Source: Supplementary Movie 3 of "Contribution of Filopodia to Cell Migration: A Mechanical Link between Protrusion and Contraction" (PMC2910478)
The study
The authors film living B16F1 mouse melanoma cells crawling on coated surfaces, with pairs of fluorescently tagged actin-binding proteins, to follow the actin structures at the leading edge during migration. They use "filopodia" as a collective name for peripheral actin bundles: microspikes embedded in the lamellipodium, filopodia projecting beyond it, and retraction fibres.

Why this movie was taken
It compares two actin cross-linking proteins in the same migrating cell. The cell was transiently co-transfected with mCherry-T-plastin and alpha-actinin-1-GFP and plated on glass coated with 5 µg/ml laminin; no drug treatment is mentioned. Left panel: mCherry-T-plastin, in grey. Middle panel: alpha-actinin-1-GFP, in grey. Right panel: merge, T-plastin red and alpha-actinin-1 green. Fluorescence microscope, 100x oil objective, 37 °C, images 30 s apart. No clock or scale bar is visible in the frames checked.

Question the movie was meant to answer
Where is each of the two cross-linkers found in the lamellipodium and filopodia as the cell migrates, and do their distributions match or differ?

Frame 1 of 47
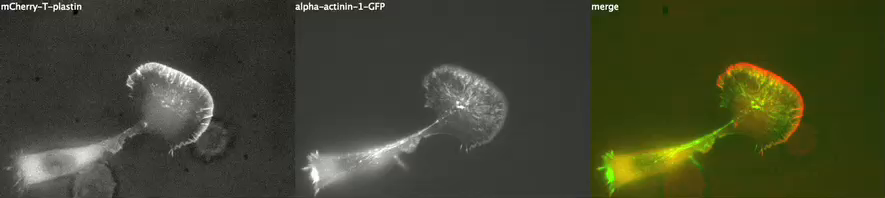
This B16F1 melanoma cell is polarised for crawling, with a broad fan-shaped lamellipodium joined by a thin stalk to a thicker trailing part. That rear part contains a nucleus-like oval, so this is probably one stretched cell, although two touching cells cannot be excluded from a single frame.

In lamellipodia generally, Arp2/3-nucleated filaments polymerise against the membrane while the network flows rearward and is disassembled or remodelled. Parallel bundles form microspikes within this sheet. Cross-linkers stiffen both structures: T-plastin is a compact monomer that packs filaments tightly, whereas alpha-actinin is a longer antiparallel dimer that spaces them more widely and also joins contractile bundles and adhesions. The experiment asks whether the two share the same actin in one cell.

Already their distributions differ. T-plastin is concentrated in a continuous band along the convex front and in short bundles running inward from it, as expected for microspikes. Alpha-actinin-1 is weaker at that rim and relatively enriched behind it, in radial bundles, central streaks, the stalk and the rear tips, probably contractile bundles and adhesion sites. The merge therefore shows a T-plastin-rich margin around an alpha-actinin-rich interior. Whether the front is advancing requires later frames.

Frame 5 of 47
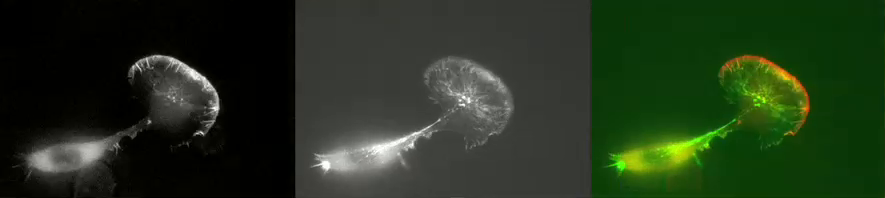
The cell is now crawling, and its rear moves most: over about two minutes the trailing end pulls in roughly three times as far as the front advances. The whole convex front moves forward, at the top as well as on the right, under a continuous T-plastin band. Since lamellipodial actin flows rearward and turns over, T-plastin is probably binding newly assembled filaments continually, rather than riding on a fixed structure. Its microspikes change position and spacing but remain rooted in the rim.

On the lower flank, the T-plastin band thins and breaks into fragments by the last frame, whereas alpha-actinin-1 still outlines the edge there. Protrusion has probably stalled on that side, leaving older actin behind.

At the rear, the broad end narrows and rounds up, leaving thin retraction fibres. Alpha-actinin-1 remains concentrated at the tip, but that spot slides inward with the rear, so it is not fixed to the laminin: it may be a sliding adhesion or collapsed actin gathered there. Its central foci and stalk bundle persist, consistent with longer-lived contractile actin. The coordinated movement favours one cell but doesn't prove it.

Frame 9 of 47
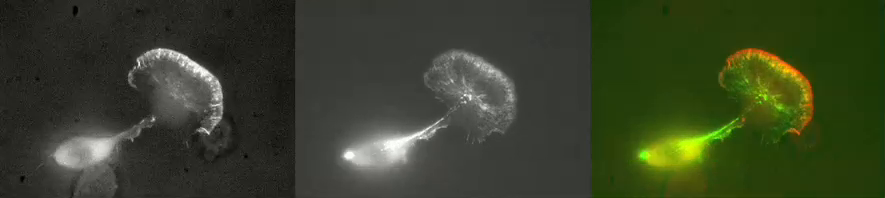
The cell is mainly bringing up its rear: over these two minutes the trailing body shortens, rounds up and slides steadily toward the stalk, its rear edge again moving about three times as far as the front. The nucleus, outlined by T-plastin exclusion, moves with it. Actomyosin contraction against the better-anchored fan is the likely driver, since the central alpha-actinin-1 foci creep forward only about half as far as the rim. Most rear retraction fibres shorten or disappear, presumably as their attachments release, and the bright alpha-actinin-1 spot keeps travelling with the tail tip.

In the fan, T-plastin keeps its rim and microspikes, but its central foci fade, even between frames of similar background, while alpha-actinin-1 persists there. The inner bundles therefore retain alpha-actinin-1 longer. On the lower flank, T-plastin now ends at a sharp corner, beyond which alpha-actinin-1 marks the ragged, non-advancing edge.

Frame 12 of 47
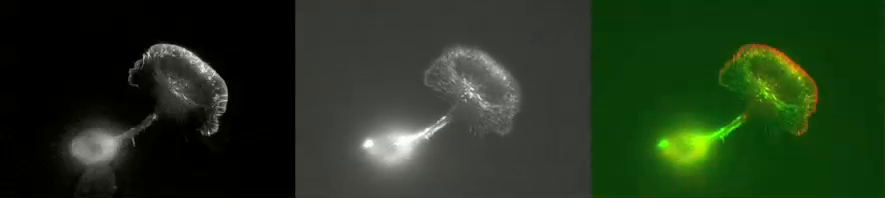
The cell keeps hauling its rear toward the fan, and most of the movement now comes from the body shortening. The tail tip moves in at a steady pace while the stalk junction hardly shifts, so the body becomes compact and rounder, with the nucleus carried inside it. It is probably getting thicker too, as contraction outpaces forward flow of cytoplasm through the narrow stalk. Alpha-actinin-1 stays intense at the sliding tip, where T-plastin has no matching spot, so that structure is selective for alpha-actinin-1 rather than simply thick cytoplasm.

The fan advances modestly along its convex front. T-plastin occupies the outermost rim and changing microspikes, with alpha-actinin-1 stronger just behind, as if it joins or persists on older filaments.

My earlier inference that inner bundles lose T-plastin first is weakened: its central foci are clear again, even between frames of similar background, and partly overlap alpha-actinin-1. The inner difference is therefore one of relative enrichment, not exclusion.

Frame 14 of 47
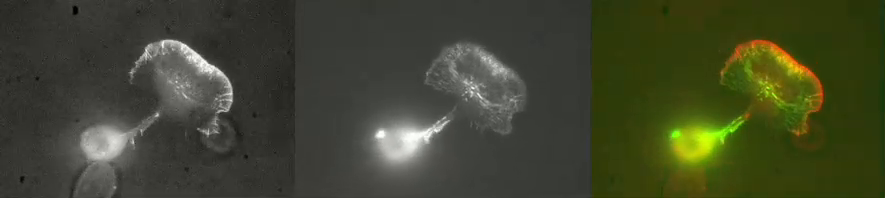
The fan is narrowing its protrusive zone while the rear keeps sliding in. At the upper-left flank, T-plastin's thin, folded edge line loses its hooked end and becomes a shorter row of oblique bundles, while alpha-actinin-1 still outlines the flank, which barely moves. This resembles the earlier change on the lower flank, and probably means that actin assembly is fading there, leaving bundles behind. T-plastin thus follows active margin more closely than the cell's outline.

The right-hand rim still advances, though only about half as far as the rear edge, and now steps out sharply from the lagging lower lobe, whose tip keeps a cluster of short T-plastin spikes. At the top of the rim, a prominent T-plastin microspike appears and then holds nearly the same position, so bundles can reorganise within 30 s.

T-plastin's bright spot where the stalk joins the fan is not an anchor: it creeps forward, a little less than the rim, so the stalk junction is carried with the fan while the body gains on it. Alpha-actinin-1's tail spot still slides much faster. The apparent rise in diffuse T-plastin mostly reflects changed display scaling, which also reveals faint neighbouring bodies.

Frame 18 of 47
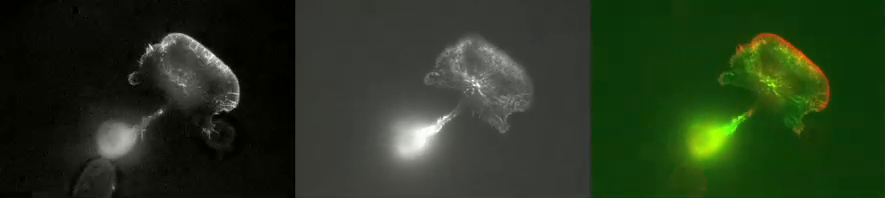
The trailing body is losing its last tail structure as it rounds up. Alpha-actinin-1's bright spot fades within 30 s and is gone by a minute, while the rear edge becomes smooth. The body also loses its fine detail, and T-plastin's nuclear shadow becomes indistinct, so the rear has probably lifted off the laminin. The spot could therefore have dispersed or moved out of focus, but its earlier sliding suggests that it was never a firm anchor.

The rear edge still travels more than one and a half times as far as the front, though more slowly than before. The convex rim pushes forward along its top and right side, under a continuous T-plastin band. The flanks lag: T-plastin forms short oblique bundles and spikes on the upper-left side, where both cross-linkers finally outline a small rounded lobe, perhaps a ruffle. The lower lobe's tip stays fixed. Alpha-actinin-1 fills this narrowing lobe, while T-plastin contracts to a star of short spikes at its tip, joined to the active rim by a thinning strand, so both proteins mark the stalled point.

Central alpha-actinin-1 foci creep forward at about half the rim's pace as streaks radiate more clearly from them. T-plastin partly shares these streaks, supporting relative enrichment rather than exclusion.

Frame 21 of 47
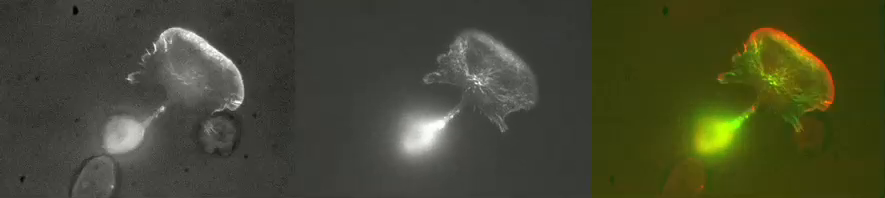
The cell is still protruding asymmetrically while its rounded body follows. The top and right rim advance steadily over 90 s as the lower lobe's tip stays put, deepening the notch between them. T-plastin tracks this difference: a continuous band lines the moving rim, while on the stalled upper-left flank its curved outline breaks into separated spikes, even though alpha-actinin-1 still outlines a rounded lobe there. At the lower lobe, T-plastin's strand to the rim is lost, isolating the star at the tip, which dims sharply in the last 30 s. Alpha-actinin-1 meanwhile strengthens into a finger-like bundle there, so the two diverge on this ageing structure.

T-plastin's bundles are also reorganising. At the rim's lower corner, several microspikes give way to a brighter, thicker bundle, probably through lateral merging. At the upper-left shoulder, a clear spike forms within 30 s and stays nearly in place as the rim beside it advances.

The body gains only slightly on the fan now, its rear edge moving little further than the rim, and T-plastin's side spikes on the stalk disappear, probably as retraction fibres detach. Central foci of both cross-linkers creep forward less than the rim. The rise in diffuse T-plastin signal follows the background, so it doesn't show greater T-plastin abundance.

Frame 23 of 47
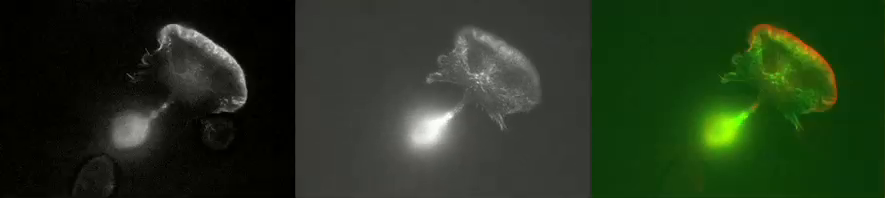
The cell continues its uneven crawl: the rounded body moves roughly twice as far as the right-hand rim over this minute, mostly in the second half, drawing closer to the fan through a still-intact stalk. The lower lobe's tip and the upper-left flank barely move, so the fan still offers a hold against which the rear can be pulled, probably by actomyosin.

At that fixed lower tip, T-plastin's star of spikes fades to a faint trace within 30 s, whereas alpha-actinin-1 stays bright in the finger-like bundle. This probably marks a stalled lobe turning into a retraction fibre, with T-plastin lost first.

Behind the advancing edge, alpha-actinin-1 now forms a clearer, patchy band, while T-plastin is strongest at the outermost rim. The two overlap in the band, which fits alpha-actinin-1 joining lamellipodial filaments slightly later or binding a remodelled network.

At the upper-left shoulder, T-plastin's prominent spikes become less distinct as the rim rounds into a corner; thin, separate spikes remain along the stalled flank. The thick bundle at the lower corner loosens into weaker streaks, so the merging I inferred was short-lived. T-plastin's overall dimming follows the background and doesn't show protein loss.

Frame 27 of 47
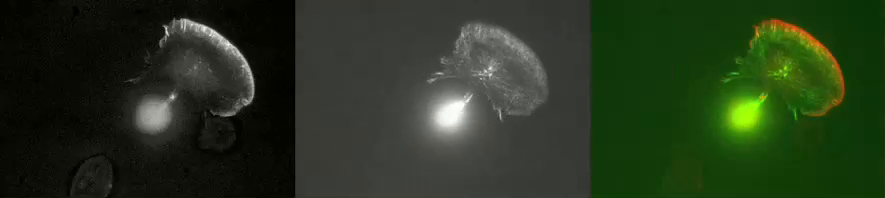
The cell is shortening from behind: over these two minutes the rounded body travels roughly three times as far as the right-hand rim, moving steadily and compressing the stalk into a short neck. The body narrows and becomes rounder, as expected if contraction draws a weakly attached rear toward the gripping fan. T-plastin's bright stalk spot is now drawn forward faster than the right-hand rim, though only about half as far as the body, so the junction itself is yielding to the pull.

The fan is giving up some lateral hold. The lower lobe's alpha-actinin-1-marked tip, previously stationary, withdraws slightly and leaves thin spikes, probably retraction fibres, while the upper-left flank's projections barely move.

At the upper-left shoulder, T-plastin's rounded lobe flattens by 90 s and several microspikes line up along the top rim, some finally just projecting beyond it. The lower corner's streaks yield to a smoother T-plastin edge. Alpha-actinin-1 remains patchy behind that edge and strong in the central foci, which creep forward with the fan, so the two cross-linkers keep their spatial offset while the bundles reorganise.

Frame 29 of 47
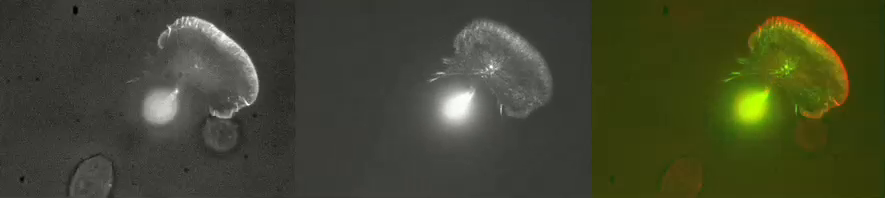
The fan is restarting actin assembly at its flanks, so the stall I described there was reversible. At the upper-left shoulder, T-plastin's small patch grows over this minute into a rounded lobe with a continuous curved rim, swelling outward beside a persistent spike. Alpha-actinin-1 outlines the same lobe, with T-plastin relatively stronger at its margin. This is probably a small new lamellipodium, although a lifted ruffle could look similar.

T-plastin's band on the lower lobe also becomes scalloped and pushes out slightly, and at the lower corner a thick bundle re-forms within 30 s and then lengthens inward. Bundles thus appear repeatedly where advancing and lagging margins meet, perhaps as converging filaments gather there. Several distinct microspikes persist along the top rim.

The rounded body still travels about twice as far as the right-hand rim, and T-plastin's stalk spot follows at about two-thirds of the body's pace, shortening the neck. Alpha-actinin-1's central foci and left-side fibres change little, so the fan keeps its hold.

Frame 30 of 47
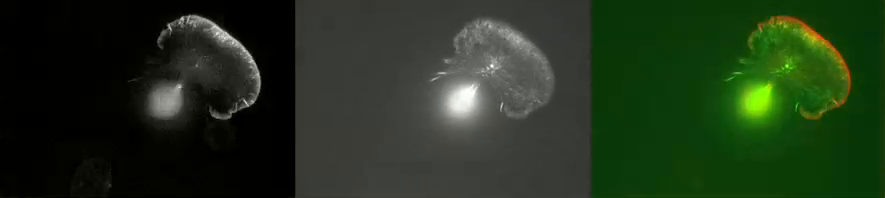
The cell continues hauling its rear into the fan with little remodelling at the front: over these 30 s the rounded body moves roughly two to three times as far as the right-hand rim, and its tapered neck shortens again. Alpha-actinin-1's central foci and left-side fibres barely shift, consistent with contraction pulling a weakly attached body toward a fan that still grips.

T-plastin still lines the upper-left lobe and lower lobe, so the renewed flank margins last at least this long, though neither clearly expands. T-plastin also faintly marks a left-side fibre in which alpha-actinin-1 is stronger, so the two share this older peripheral bundle in different relative amounts. The convex rim keeps T-plastin outermost, with alpha-actinin-1 patchy behind it. T-plastin's sharp overall dimming includes the background and neighbouring bodies, so it doesn't indicate release from actin.

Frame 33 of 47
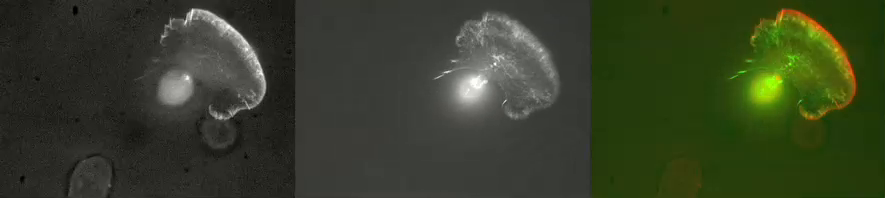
The cell has nearly absorbed its neck. Over 90 s the rounded body moves more than twice as far as the right-hand rim and draws level with T-plastin's stalk spot, which also moves forward but more slowly. Alpha-actinin-1 now resolves into irregular bright strands where the body meets the fan, probably neck bundles bunching up as they shorten, although a change in focus or thickness could also reveal them. The outer tip of its long left-side fibre begins to slide inward, at over half the rim's pace, so the fan's hold there is starting to yield.

The upper-left lobe's recovery was short-lived: T-plastin's curved band breaks into a ragged line of angular spikes, while alpha-actinin-1 still outlines the lobe. The top rim advances past it, and T-plastin bundles gather into a stout microspike at the step, again where moving and lagging margins meet. The lower lobe's T-plastin band gains short microspikes without clear expansion. Nearby, T-plastin foci cluster behind the rim as the corner bundle persists, perhaps remnants of disassembling microspikes.

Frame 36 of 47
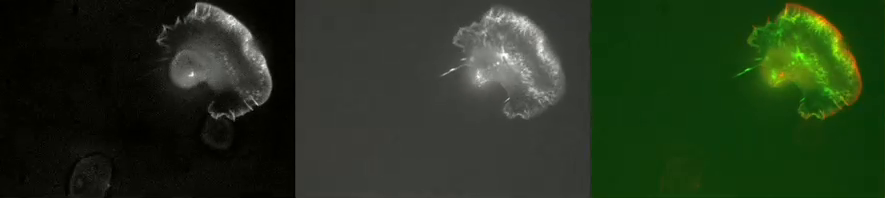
The trailing body merges with the fan. It keeps moving two to three times as far as the rim, slowing only slightly. Within the first 30 s its outline and nuclear shadow sharpen and its alpha-actinin-1 glow collapses, while diffuse signal spreads into the fan's centre. The rounded rear has probably come down onto the laminin and joined its cytoplasm to the flatter front, carrying the nucleus in, so part of the lost glow is a thick body coming into focus.

T-plastin's spot advances at about the rim's pace as the faster body slides past it, shifting from the body's leading side to its middle. It is therefore probably slower cortical or substrate-side actin belonging to the fan. The long left-side alpha-actinin-1 fibre now slides inward about as far as the rim advances, so it no longer holds fast.

Alpha-actinin-1 now forms two zones: a spiky band behind the rim, and an arc of short bundles from the central foci to the lower corner, perhaps condensed older network ahead of the incoming cytoplasm. T-plastin joins both but still marks the outermost edge. The rim becomes uneven and the lower lobe angular. T-plastin's display rescales, but alpha-actinin-1's background is constant, so the new arrangement is real.

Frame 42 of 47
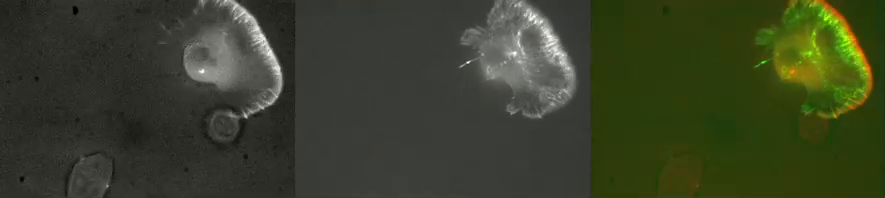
The cell now moves more as one unit: over three minutes the right-hand rim advances steadily, at nearly the body's pace, whereas before the rear moved two to three times faster. With the neck gone, the rear is probably limited by how fast the front protrudes.

T-plastin's bright spot keeps its place beside the nuclear shadow as both move, so body and spot no longer slide past each other. The long alpha-actinin-1 fibre on the left shortens and its outer tip slides inward faster than the rim advances, so it is being dragged or disassembled rather than gripping.

T-plastin's uneven rim, with a transient bright wedge, straightens into a smooth edge with closely spaced inward-running microspikes. Alpha-actinin-1 overlaps their inner parts, while T-plastin still marks the outermost margin. T-plastin's inner foci largely fade, even at similar background levels, though alpha-actinin-1 foci and streaks remain; inner actin may be disassembling or exchanging cross-linkers.

On both flanks T-plastin thins to separate spikes while alpha-actinin-1 still outlines lobes, again separating active margin from cell outline.

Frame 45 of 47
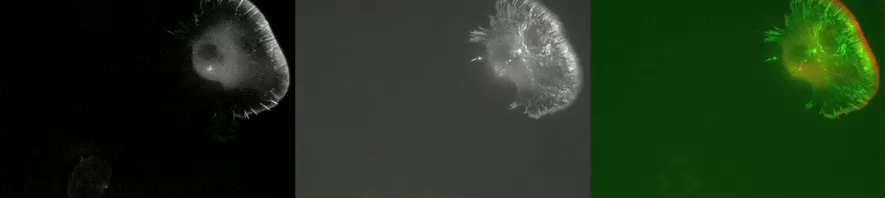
The cell keeps crawling as one unit while its flanks turn from smooth lobes into separate bundles. Over these 90 s the rim advances steadily and the rear edge moves about as far. T-plastin's bright spot travels with the nuclear shadow.

At the upper-left flank, alpha-actinin-1's rounded lobe gives way within 30 s to a fan of finger-like bundles, and the lower lobe's tip thins into spikes. T-plastin faintly marks some of these. The lamellipodial sheet has probably withdrawn, leaving bundles as retraction fibres. Along the stationary lower edge, T-plastin's microspikes become distinct and some project beyond the rim, as if they outlast the network between them.

Fine alpha-actinin-1 streaks also sharpen across the fan, filling an oval zone between rim and centre that had held little of it, and small T-plastin foci reappear there. Focus may have shifted toward the substrate, which weakens my inference that inner T-plastin structures had disassembled; new bundles forming there would look similar. At the advancing rim, T-plastin remains outermost, with alpha-actinin-1 overlapping just behind.

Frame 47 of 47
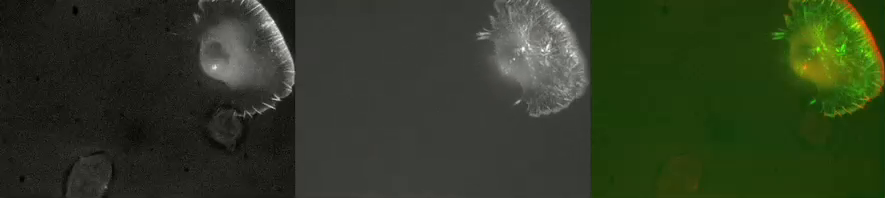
The cell finishes the movie still crawling as a compact unit and letting go of its last hold behind. The isolated alpha-actinin-1 fibre off the left side fades within 30 s and is gone by a minute, while the finger-like bundles above it shorten and the lower lobe's spikes reduce to one that shifts slightly inward. These retraction fibres are probably detaching or disassembling as the body pulls forward. The body and T-plastin's spot advance together, at roughly the rim's pace, although the rim now meets the field edge.

Along the lower edge, T-plastin's distinct microspikes hold nearly the same positions throughout, so bundles here last at least a minute beside a protruding front. T-plastin's diffuse brightening again follows the background.

The spatial offset thus lasts to the end: T-plastin marks the outermost rim and microspikes, overlapping alpha-actinin-1 just behind, whereas alpha-actinin-1 dominates inner foci, streaks and trailing fibres. The distributions overlap without matching; the movie doesn't show what sets the difference.

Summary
This melanoma cell crawls by extending an actin-rich lamellipodium over laminin while its rear catches up, probably pulled by actomyosin contraction. At 0 min a fan was joined by a long stalk to a nucleus-containing body; their later merger, leaving one nuclear shadow, supports a single cell. The front advanced at a fairly even pace, but the rear changed speed. It moved over three times as far as the front until about 5.5 min, and by 6.5 min the body had shortened and rounded. Its alpha-actinin-1 tail spot, which had been sliding inward from the start, dispersed or left focus at about 7–7.5 min, and the rear slowed. From about 11 min it sped up again to two to three times the rim's pace, compressing the stalk until the body merged with the fan at about 16–17.5 min. Afterwards front and rear moved at similar speeds, and the trailing fibres slid inward and shortened or disappeared by 23 min.

Throughout, T-plastin lined the protruding rim and changing microspikes, while alpha-actinin-1 marked the network behind, central foci and trailing bundles. Protrusion was uneven: the flanks stalled, the upper-left one re-formed a lobe at about 14 min, and it broke into spikes again by 16 min.

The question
The two cross-linkers overlap but don't match. T-plastin forms a continuous band at the outermost lamellipodial edge and extends along microspikes. Alpha-actinin-1 reaches nearly the same edge but is weak there, strongest in a patchy zone behind T-plastin's peak, and dominant in central foci, streaks and retraction fibres. They share the inner parts of microspikes and, faintly, some trailing fibres, so the difference is relative enrichment, not exclusion. Frames 1, 14, 27, 33 and 47 show the offset persisting.

The movie answers clearly for the lamellipodium and partly for filopodia: few bundles project beyond the rim, and 30 s intervals cannot follow their assembly. It shows one cell expressing tagged copies of both proteins, with changing focus and, for T-plastin, changing display scaling.

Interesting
1. Where the flanks stall, T-plastin's band breaks into spikes and then fades while alpha-actinin-1 persists. At the lower lobe's fixed tip, a star of T-plastin spikes dims between 9.5 and 10.5 min as alpha-actinin-1 strengthens in the same place (frames 20–22). I am confident of the pattern, less of the cause: ageing actin may swap cross-linkers. In fission yeast, the plastin relative fimbrin and alpha-actinin compete for filaments according to their residence times [PMC6557641]. Photobleaching recovery of both proteins at stalled and moving edges, and acute Arp2/3 inhibition, could test it.

2. Thick T-plastin bundles repeatedly appear where advancing and lagging margins meet (frames 29, 33). Filaments may converge there as the edge shears. Confidence is low to moderate, since several were short-lived. Faster TIRF imaging with actin speckles, or patterned laminin that imposes such steps, could test it.

3. The rear moves fast, slows as its tail structure is lost and the body rounds, speeds up as the stalk collapses, then matches the front (frames 1–47). Contraction may drive the fast phases and protrusion limit the last. I am confident of the speed changes, not the mechanism; myosin is not labelled here. Myosin II inhibition, stalk ablation and traction-force microscopy would separate pulling from protrusion.

